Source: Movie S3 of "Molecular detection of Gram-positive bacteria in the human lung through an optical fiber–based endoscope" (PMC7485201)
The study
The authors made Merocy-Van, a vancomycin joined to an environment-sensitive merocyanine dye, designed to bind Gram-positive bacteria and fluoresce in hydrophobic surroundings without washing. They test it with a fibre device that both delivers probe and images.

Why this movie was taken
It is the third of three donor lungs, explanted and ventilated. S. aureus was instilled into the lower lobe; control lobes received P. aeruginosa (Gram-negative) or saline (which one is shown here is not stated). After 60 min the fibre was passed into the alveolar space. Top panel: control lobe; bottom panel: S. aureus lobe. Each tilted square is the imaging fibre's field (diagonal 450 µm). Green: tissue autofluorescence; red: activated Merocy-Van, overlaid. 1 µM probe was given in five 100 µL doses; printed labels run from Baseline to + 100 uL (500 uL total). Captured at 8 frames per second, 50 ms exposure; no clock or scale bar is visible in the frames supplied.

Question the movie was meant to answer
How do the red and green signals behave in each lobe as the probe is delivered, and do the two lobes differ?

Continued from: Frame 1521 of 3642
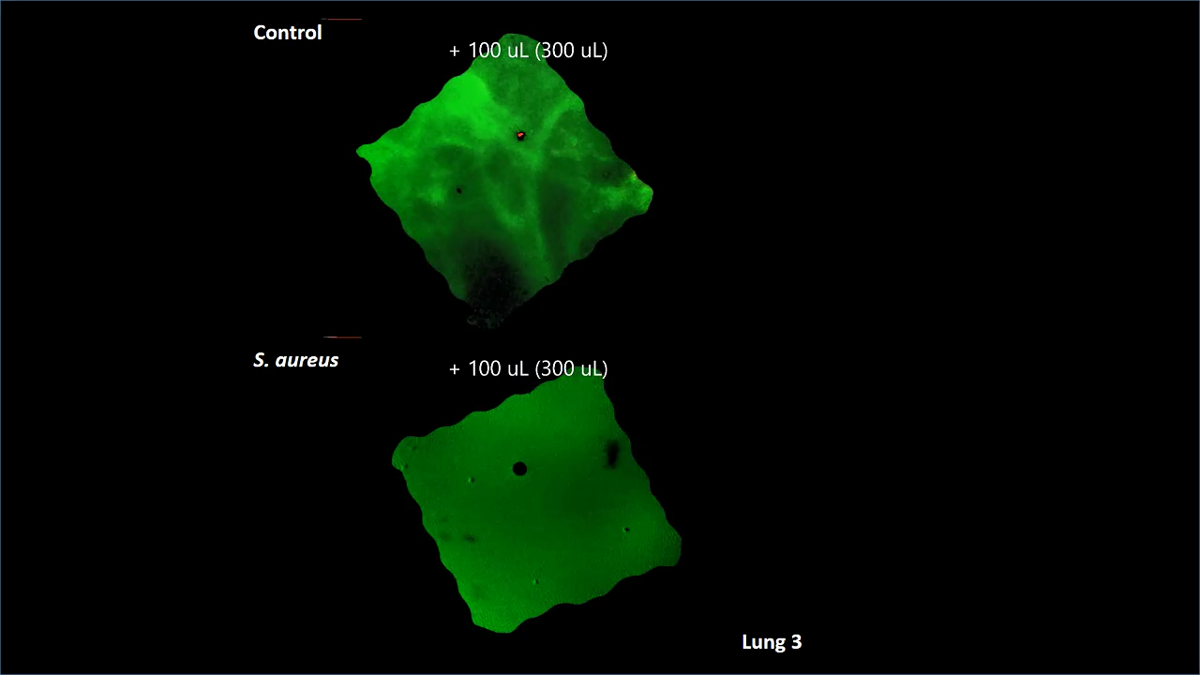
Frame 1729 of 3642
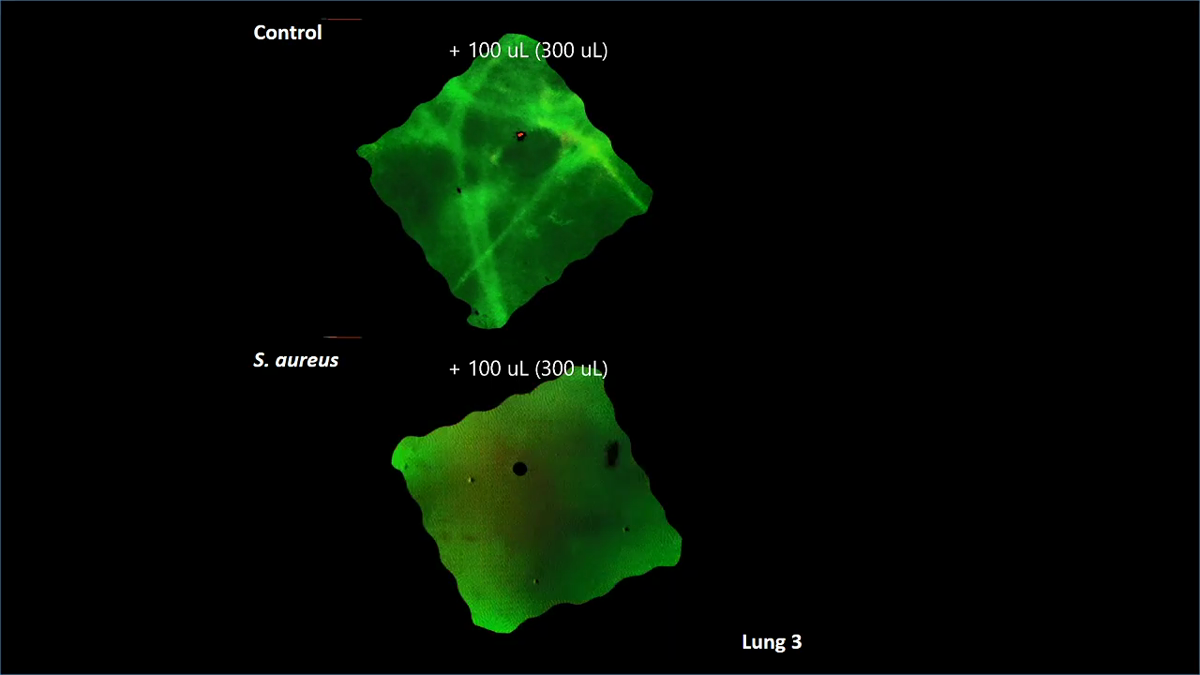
The S. aureus lobe now gives the longest Merocy-Van signal so far, without a new dose label. Probe signal spreads around a rounded outline about 150 µm across, probably a bubble or airspace edge, and persists for about 5 s, roughly one breath, at 30 movie frames per second. The outline shifts toward one margin and then nearly holds, before most signal fades to a weak central haze as the tissue blurs. Early on, brightly autofluorescent areas carry almost no probe signal, which argues against simple spill.

This return without a dose shows that activated dye stayed nearby and was brought back, in fluid or on tissue, as contact resumed. Surfactant, lipid or out-of-focus bacteria could activate it, but no distinct bacterial points resolve. The dark patch that shows faint probe light is a fixed feature of the tip, seen since baseline, so it is not a bacterial cluster.

The control's elastin-rich strands stay against the tip while a dark gap opens and largely closes, probably local lift-off. Its probe signal stays weak, mostly on a marginal strand, so the lobes now differ in amount, though not yet in proven bacterial binding.

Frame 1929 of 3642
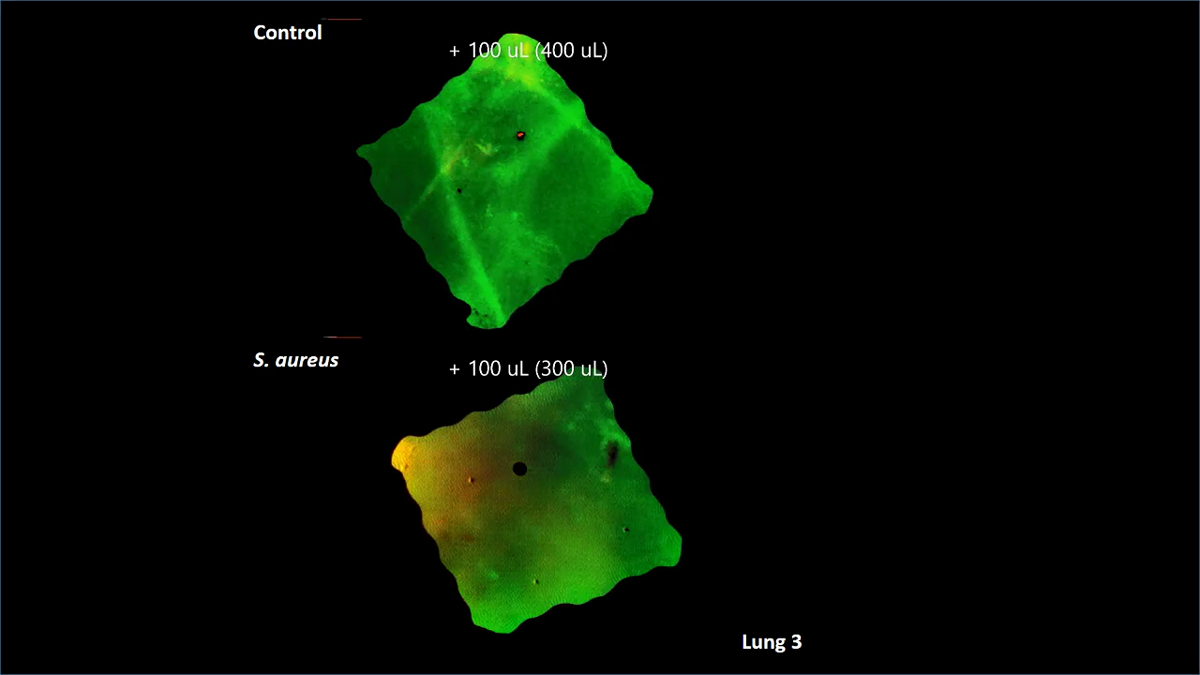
Activated Merocy-Van in the S. aureus lobe now seems to belong to material that repeatedly meets the tip, not to one passing wave. Both signals first vanish for under a second, at 30 movie frames per second. Autofluorescence then returns strongly with probe confined to one side, and probe floods most of the field. Both vanish again for about 3 s, broken by a flash of autofluorescence without probe, then return with probe strongest along the same margin and no new dose label. Because autofluorescence can come back alone, the light was on and neither spill nor a dye film on the tip explains the pattern well; the source is probably fluid or tissue. Dense out-of-focus bacteria or lipid-rich exudate could both produce this haze. Fine granules appear near the opposite margin, but not as distinct probe-positive bacteria.

The control's elastin-rich strands briefly lose contact, then change arrangement in one step as the 400 µL recording begins, with only weak probe patches. The lobes' difference in amount thus recurs, despite unequal dosing labels.

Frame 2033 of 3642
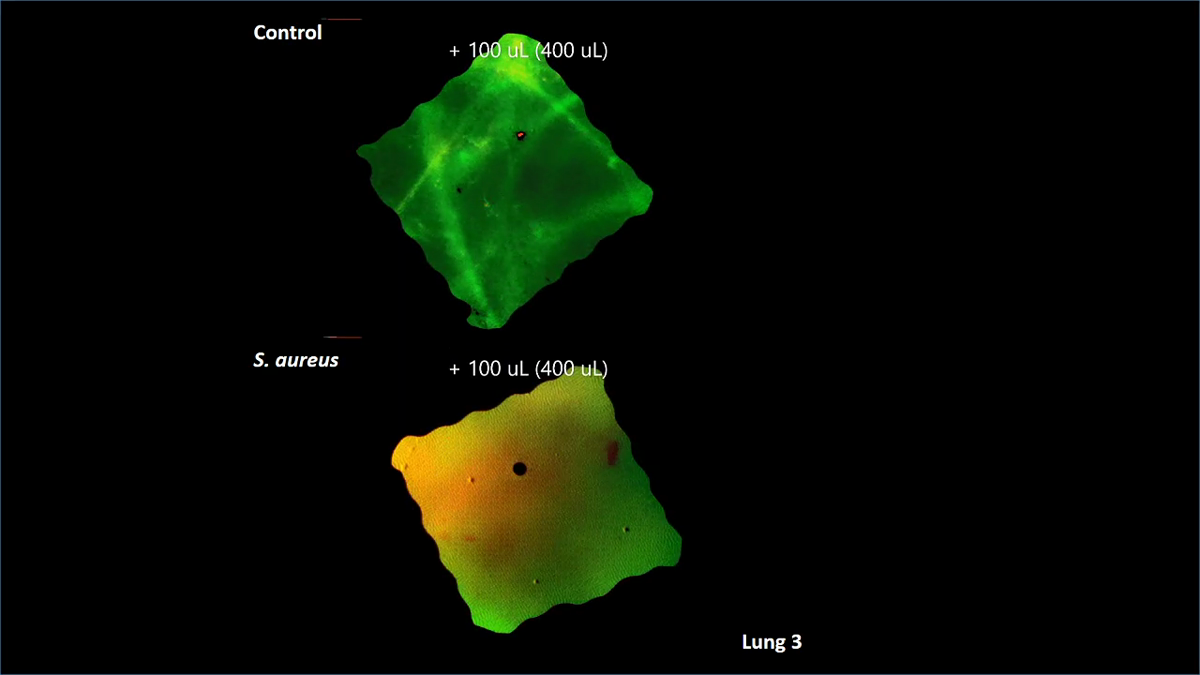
Activated Merocy-Van surges again in the S. aureus lobe, this time with its 400 µL label. Just before, probe signal along one margin steps down while autofluorescent granules and a fold near the opposite margin sharpen. This happens in the gap between labels, so it is probably the start of a new recording and not dye leaving. As the label appears, that tissue detail vanishes within about a quarter of a second, at 30 movie frames per second, and a smooth probe haze spreads from the margin across the centre, then brightens over about 1 s. The dose probably pushed dye-bearing fluid or exudate between tip and tissue. Surfactant, lipid or blurred bacteria could activate it; no bacterial points resolve. One marginal corner loses and regains probe signal, so the dye there is not simply stuck to the tip.

The control's elastin-rich strands sharpen against darker airspaces, then blur as a broad band comes into contact, consistent with gentle shifting of the wall. Only weak probe patches persist near a strand junction. Both lobes now carry the same dose label, so the difference in amount no longer rests on unequal dosing, although fluid and contact at the tips still differ.

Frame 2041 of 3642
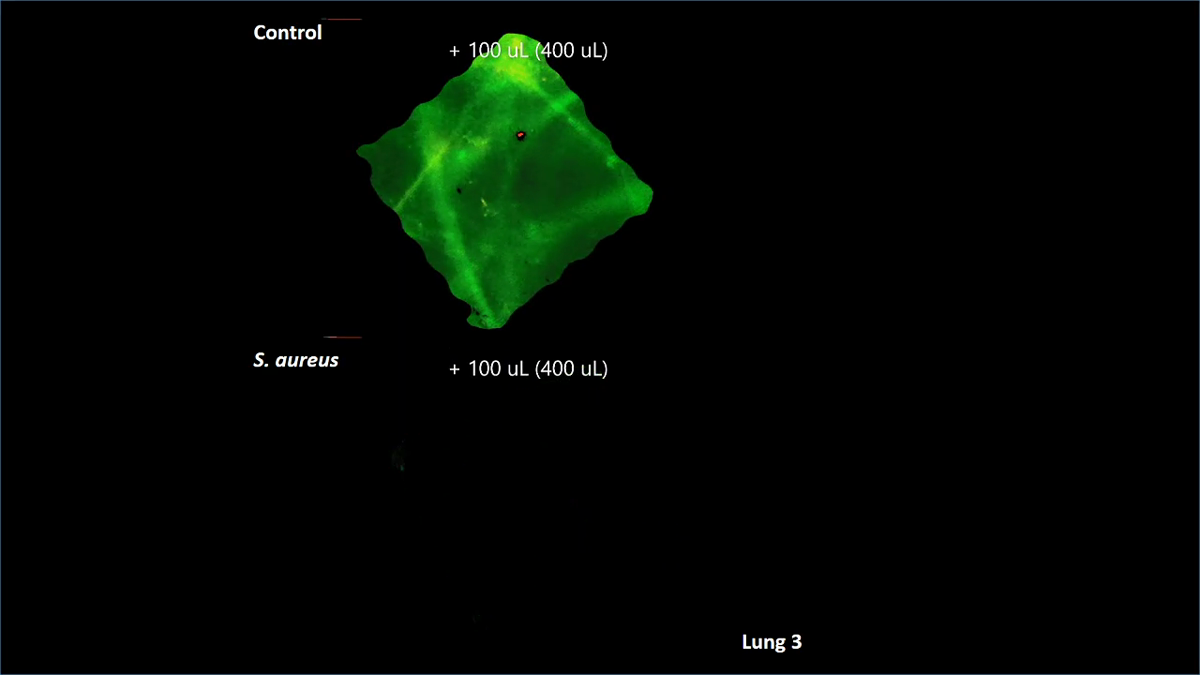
Whatever held activated Merocy-Van in the S. aureus lobe has probably parted from the tip along with the tissue. Probe haze and autofluorescence both vanish in under a quarter of a second, at 30 movie frames per second, and stay gone, leaving only a faint trace at the margin where probe had been strong. Unbinding or bleaching would hardly erase two independent signals so fast, so the loss says nothing about bacterial binding. A residual film of activated dye on the tip should have stayed lit, unless illumination stopped. Air would look dark, but so could fresh probe solution pushing tissue away, since the dye is dim in water; the recent 400 µL label makes that plausible, and a breath lifting the wall is the alternative.

The control's elastin-rich strands stay in contact and shift little. A small irregular patch between them becomes more distinct, with weak probe signal, probably debris or tissue coming into focus rather than new binding.

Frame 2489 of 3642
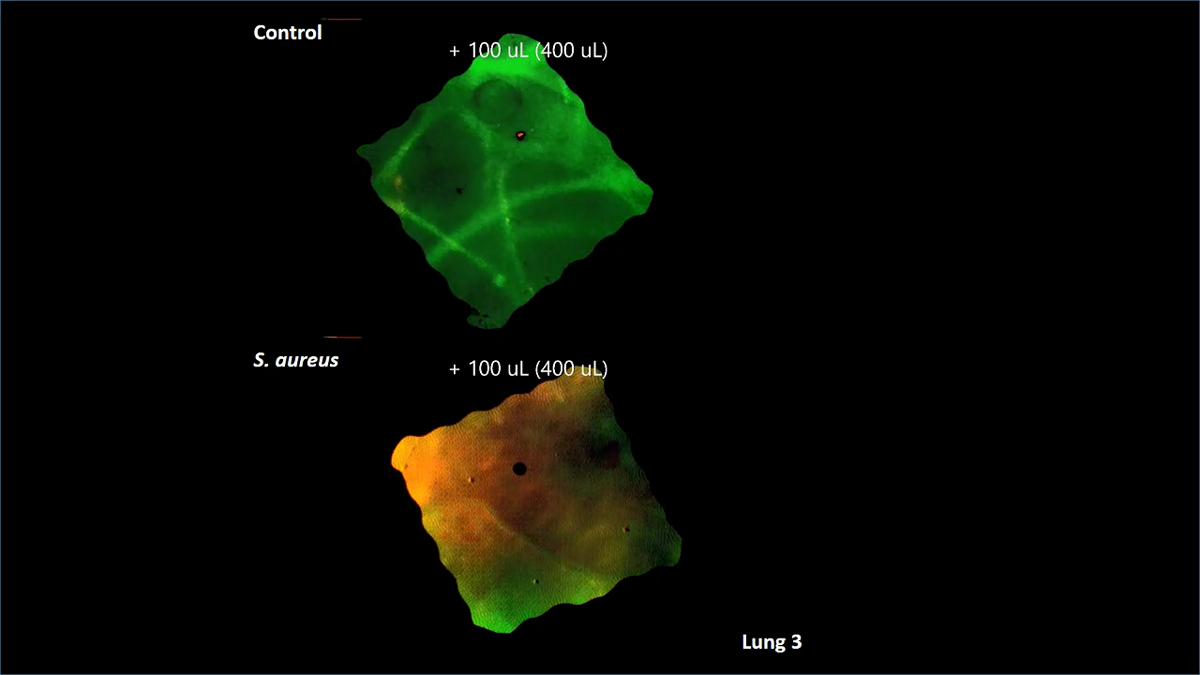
Material bearing activated Merocy-Van meets the tip again and again in the S. aureus lobe, each contact lasting up to about a breath. Probe signal returns along the familiar margin and centre, disappears with the tissue, then reappears in nearly the same pattern without a new dose label. It is lost a second time, and blurred autofluorescence briefly comes back without it. Probe signal then spreads over most of the field and holds for nearly 5 s, at 30 movie frames per second, mottled and crossed by a steady curved edge, probably a fold or fluid boundary. That texture suggests dye held on tissue or exudate rather than only a free-flowing bolus. Dense bacterial deposits could contribute, but the patches are far larger than single cocci. Autofluorescence returning alone shows that the light was on, so a dye film stuck to the tip is unlikely.

The control's elastin-rich strands fade to an even glow, then return as a rearranged network around rounded areas, probably alveolar openings. A dark gap opens and closes, and one roughly 75 µm ring may be a bubble. Probe stays confined to weak strand patches, so regained contact alone does not produce the infected lobe's widespread signal.

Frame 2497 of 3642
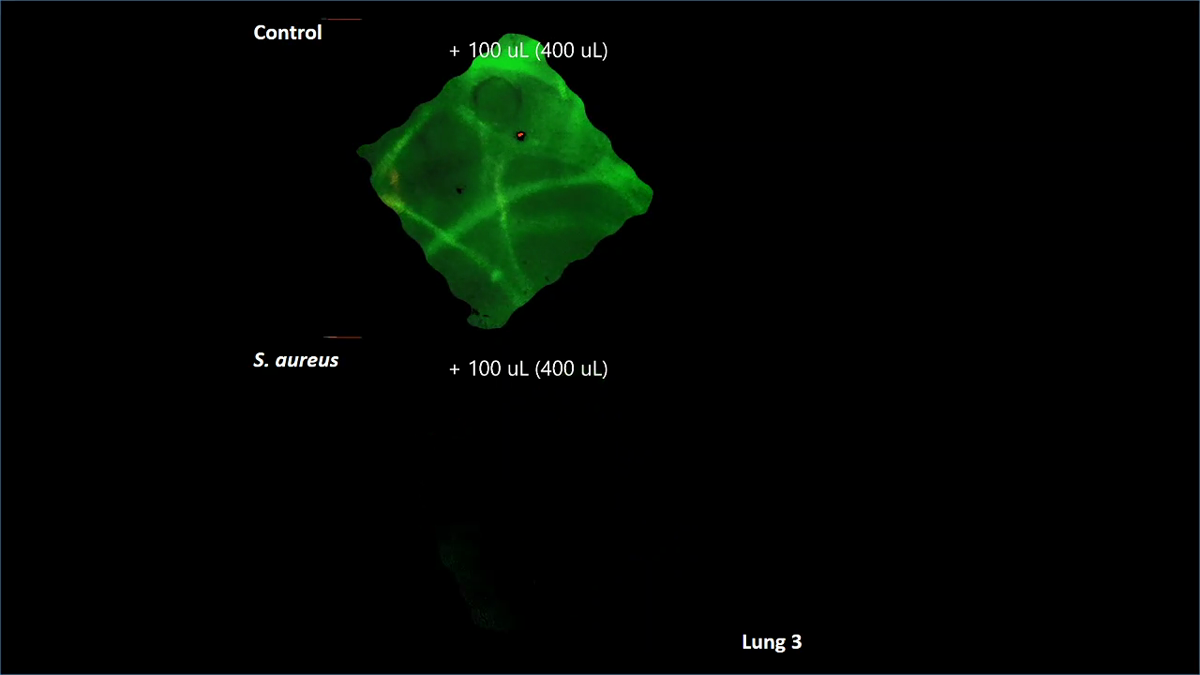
The material bearing activated Merocy-Van parts from the tip in the S. aureus lobe before the autofluorescent tissue does. Probe signal disappears almost everywhere within about a quarter of a second, at 30 movie frames per second, including at the margin where it was strongest. The mottling and curved edge go too, leaving an even autofluorescent glow with a soft-edged dark gap, probably blurred tissue lifting away. Almost all of that is gone just as quickly.

This order again argues against a dye film on the tip, since a film should have outlasted the tissue contact. Dye unbinding would not be so sudden, so a shift of fibre, fluid or tissue, perhaps with a breath, is likelier. A splice in the recording cannot be excluded, but no label change accompanies the loss.

The control's elastin-rich strands shift only slightly and keep their weak probe patch.

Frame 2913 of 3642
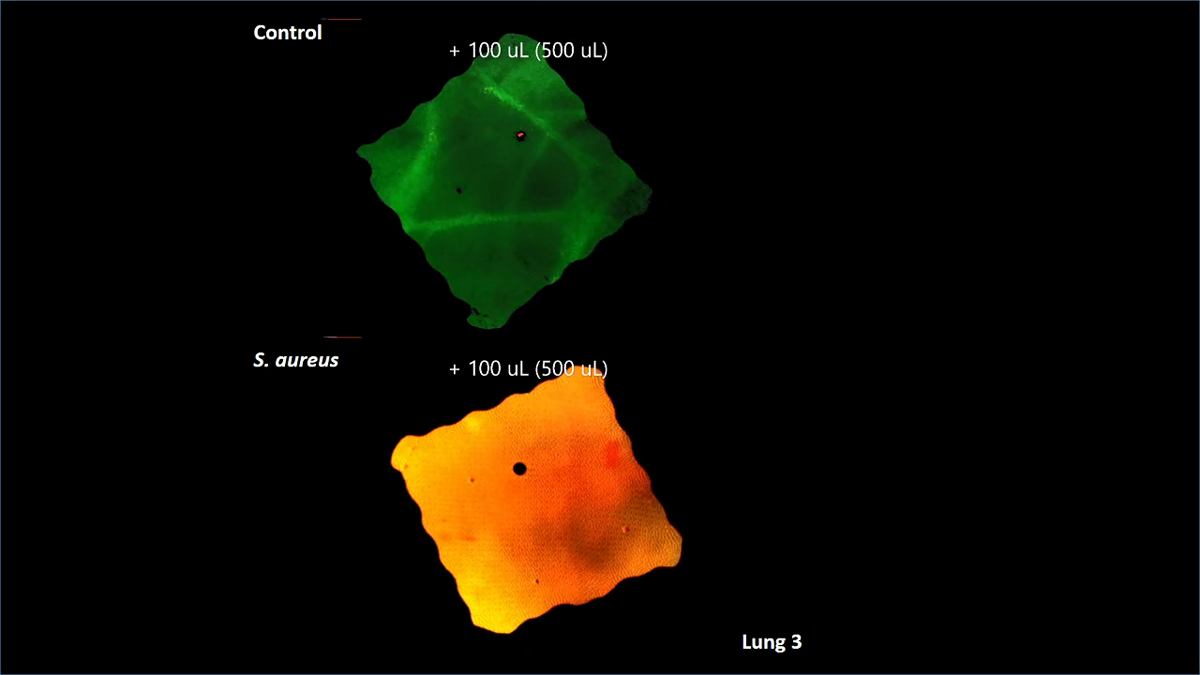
Activated Merocy-Van reaches its strongest level yet in the S. aureus lobe, while the control's weak signal almost disappears. Tissue first returns for about 2 s, at 30 movie frames per second, with autofluorescence as bright as before and almost no probe signal, arguing against both spill and a tip film. Streaky probe-positive material then meets the familiar margin and persists for nearly a breath, probably dye held on exudate or tissue. With the 500 µL label, the new recording's mottled tissue and bright fold give way to a smooth glow across the field that brightens for about 5 s. Dense bacteria, surfactant or lipid could hold the dye, but no single bacteria resolve. A patch of about 15 by 30 µm that seems probe-rich is the fixed dark mark seen on the tip since baseline, so it does not show dye activating in the tissue. Autofluorescence-channel signal rises too, so dye spill into that channel or closer contact may contribute.

The control's elastin-rich network lifts away and returns twice, about 5 s apart, which supports ventilation as a cause. Its 500 µL label then brings a different, dimmer strand arrangement, probably with the switch of recording, and almost no probe signal despite matched dosing.

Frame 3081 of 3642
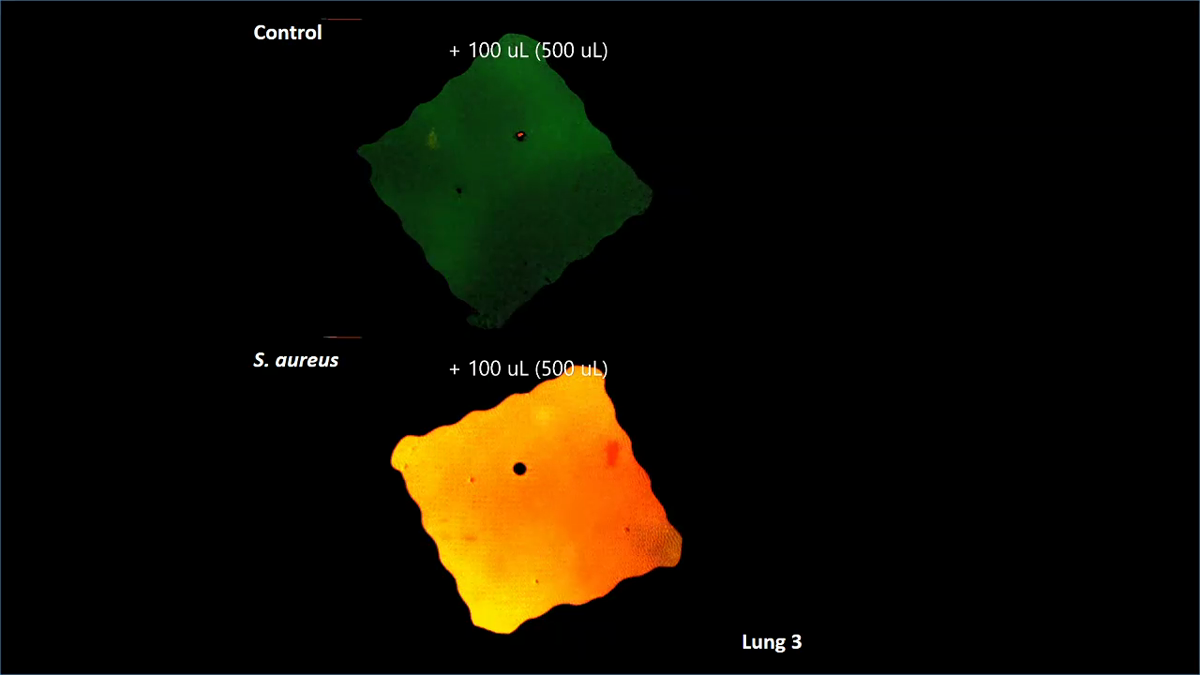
Activated Merocy-Van stays in front of the tip in the S. aureus lobe, without the abrupt losses that ended earlier surges. Over nearly 6 s, a little more than one breath, at 30 movie frames per second, the glow becomes more even, and a shadowed area near one margin fills in. Dye-bearing fluid or exudate has probably spread there. Autofluorescence-channel signal also rises, from closer tissue contact or dye spill. The area at the probe channel's ceiling grows from about half the field to more than four-fifths, which would hide any further probe increase. Blurred bacteria could contribute, but none resolve. The fixed mark on the tip holds still while the haze redistributes.

In the control, probe signal briefly traces the rim of a rounded alveolar opening, probably dye on its lining. One corner of the elastin network lifts off and returns, then the whole network fades to a dim glow. A small, weakly probe-positive patch outlasts its strand, suggesting adherent material. The lobes still differ greatly in amount of signal, but the control's poor contact now limits comparison.

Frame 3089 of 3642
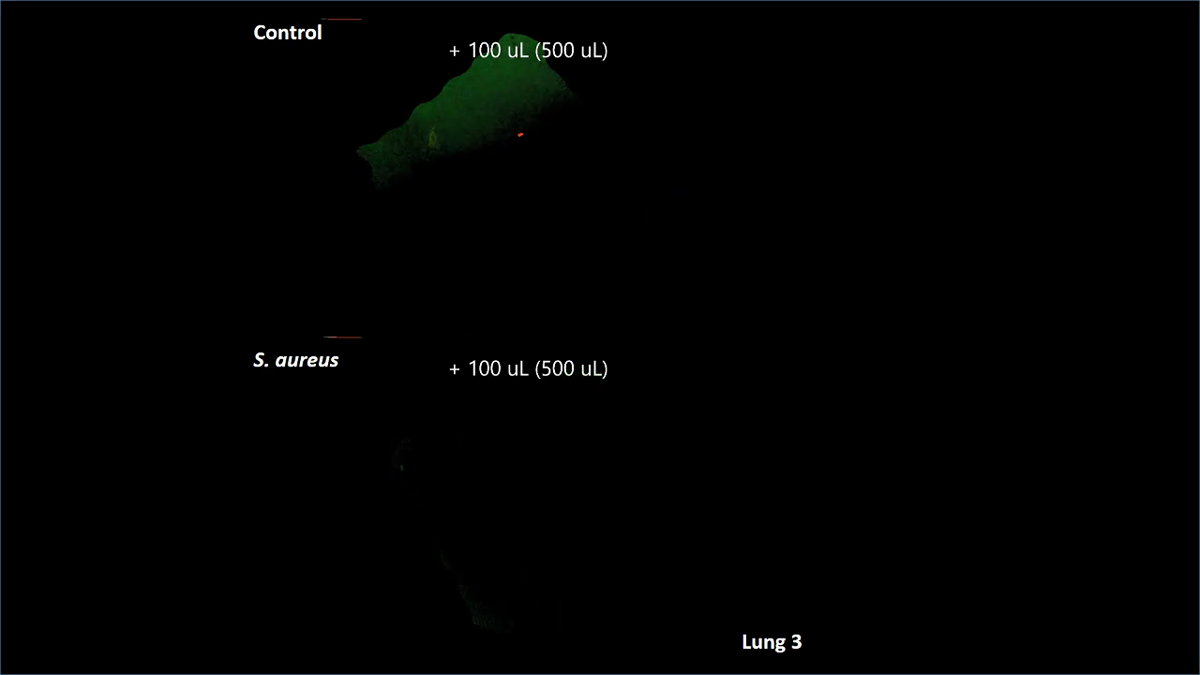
The material bearing activated Merocy-Van in the S. aureus lobe has probably parted from the tip with the tissue, ending the steady contact I described. Probe and autofluorescence fall from their highest levels to almost nothing within about a quarter of a second, at 30 movie frames per second, and stay gone apart from a faint autofluorescent trace along one margin. Dye unbinding or bleaching would hardly be so fast, so this does not show loss of bacterial binding; interrupted illumination remains possible. Probe light over the fixed mark on the tip disappears too, so the mark holds no lasting dye of its own.

In the control, tissue probably lifts away from more than half the tip, since autofluorescence fades gradually into darkness and survives along one margin. The weakly probe-positive patch persists at the edge of that contact, so it may be adherent to either tissue or tip. With both tips losing contact, neither lobe is now informative about binding.

